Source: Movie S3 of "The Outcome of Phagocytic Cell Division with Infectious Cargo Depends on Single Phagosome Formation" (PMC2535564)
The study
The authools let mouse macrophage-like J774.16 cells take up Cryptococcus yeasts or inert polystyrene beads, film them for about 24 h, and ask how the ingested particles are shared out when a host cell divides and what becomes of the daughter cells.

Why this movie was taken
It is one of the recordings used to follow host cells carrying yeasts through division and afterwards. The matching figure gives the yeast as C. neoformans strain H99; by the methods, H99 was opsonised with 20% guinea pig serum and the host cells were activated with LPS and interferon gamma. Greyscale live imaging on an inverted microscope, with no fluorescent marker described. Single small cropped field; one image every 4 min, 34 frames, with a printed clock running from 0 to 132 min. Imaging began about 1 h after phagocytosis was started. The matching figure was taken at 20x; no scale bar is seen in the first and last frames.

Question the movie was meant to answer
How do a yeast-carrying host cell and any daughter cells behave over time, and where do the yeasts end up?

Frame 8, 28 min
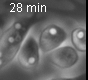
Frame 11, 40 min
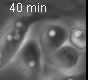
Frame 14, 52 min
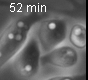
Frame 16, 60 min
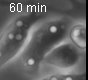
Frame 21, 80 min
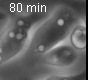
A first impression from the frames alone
Reunion starts on the elongated-macrophage side of the sister border, away from the dark link at the three-cell junction. Seen: at 48 min a dark link lies at the junction with the small neighbour. At 56 min this end is still an open pale cleft, and the sisters are continuous at the other end. Known: a midbody bridge that widens should open outward from the bridge. Inference: if the dark link was the bridge, continuity arose elsewhere, favouring new membrane fusion or overlap of lamellae. If the true bridge lay nearer the elongated macrophage, where the cells may have touched at 20-24 min, furrow regression remains possible. The site of first opening could therefore separate the two routes, which the notes left tied.

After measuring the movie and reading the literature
Where two sister macrophages rejoin after division
In the one recorded case, two yeast-carrying sister cells merge into one outline about 40 minutes after dividing and the border vanishes first on one side, but the film is too coarse to place the division bridge, so this cannot tell fusion of two cells from a division that failed late.

What cannot be tested comes first: no marker for midbody or membrane, no depth and a 4-min interval, so neither completed abscission nor true cytoplasmic continuity is shown. This is one event in one of four movies.

A macrophage holding two visible yeasts divides, one yeast goes to each daughter, and at about 60 min the daughters share one outline. The authors show the sequence in Fig 5A and call it fusion after completed division. The first reader noticed that reunion begins on the elongated-macrophage side, away from a dark link at the three-cell junction, and thought this might favour new membrane fusion.

The geometry is right. At 52 min a pale ridge of about 18-23 grey levels separates the sisters on that side; at 56 min it is 7-10, while the junction side is still at 42-63. The weakest place at 56 min is on that side whichever of four reference frames is used. The order rests on a single frame. The merger lasts: on the line between the yeasts the ridge is 22-74 in 8 of 8 frames before and 0-3 in 19 of 19 after.

The inference fails at its premise. The site of the dark link is bright open gap at 28 and 36 min, darkens at 40 min, is deepest at 48 min and is clear at 52 min, when the neighbour's tip touches the lower sister there. A bridge left from furrowing should have been present throughout, so the link is best read as a passing contact (inference).

I then asked whether the real bridge lay at the opening. The answer depends on the reference. A brightness dip recurs near L=11-15, beside the opening at L 5-13, but in most frames it is no deeper than dips on control borders. In lab coordinates the weakest gap at 24-32 min lies at L 15.5-19, inside the cleft that survives at 56 min, which speaks against reopening from the bridge; upper-yeast coordinates put it at 12.5-15. The cells move by as much as the distance in question. The opening site therefore does not separate the routes in this film.

I rank late cytokinesis failure at 42%, fusion at 30% and lamellar overlap at 22%. In Movie S4 the sister border is kept in 14 of 14 measured frames; S1 and S2 sisters stay apart in sampled frames.

Cytokinesis failure in particle-loaded macrophages is known (PMC5127043), and both routes are described after chrysotile (PMC4891019). What is left as new is small: the measured order of opening, and the caution that fusion after completed division is not established for this event.

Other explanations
1. New fusion after completed abscission (authors' reading), about 30%. For: pale border visible from 28 to 52 min, loss within 4-8 min, and the lab-frame weak site at 24-32 min lies away from the opening; broad contact surface is a common osteoclast fusion form (PMC6221100). Against: completed abscission never shown.
2. Overlap of spread lamellae at 56 min, true continuity later, elsewhere or absent, about 22%. For: no z; residual ridge of 7-10 grey levels over the opened part at 56 min. Against lasting overlap: one outline and no centre-line ridge in 19 of 19 frames from 60 min; the lower yeast moves up the shared body.
3. The dark link is the midbody and continuity arose away from it (first reader's favoured branch), about 5%. Against: its site is bright gap at 28 and 36 min, and the link is gone at 52 min when the neighbour's tip reaches that place.
4. Drift, focus or splice artefact, about 1%: neighbouring borders stay sharp, consecutive frames all differ.

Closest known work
Nearest: PMC2535564 itself (opened in passages): same event, named fusion; left as new is only the measured one-sided order of opening and the lack of evidence for complete abscission.
PMC5127043 (opened in passages): nanoparticle-loaded macrophages fail cytokinesis and become binucleate, 9.97% vs 0.83%, with a movie; other cargo, no opening site in what I read.
PMC4891019 (opened in passages): chrysotile causes cytokinesis regression in RPE-1 and LC-HK2 after 4-16 h; in some cells the bridge seems resolved and the daughters then fuse. Same two routes; other cells, slower.
PMC4751386 (opened in passages): osteoclast precursors become polyploid by incomplete cytokinesis as well as fusion.
PMC6221100 (opened in passages): osteoclast fusion by broad contact (45%) or phagocytic cup (43%); not post-mitotic sisters.
PMC8016882 (opened, search words not matched; abstract only): mycobacterial giant cells.
No paper found that relates opening site to the midbody in yeast-loaded macrophages.

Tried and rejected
A fixed straight line along the border gave false zeros before 56 min; replaced by straightened strips and jittered lines. Automatic tracking of the lower yeast jumped after about 84 min; late yeast positions were read from the frames by hand for the persistence test. My first reading, that the bridge lies within 1 px of the opening, was tested in four reference frames and dropped, because the answer changes with the frame. The claim that the faint dip is a persisting bridge was dropped because control borders give similar dips.

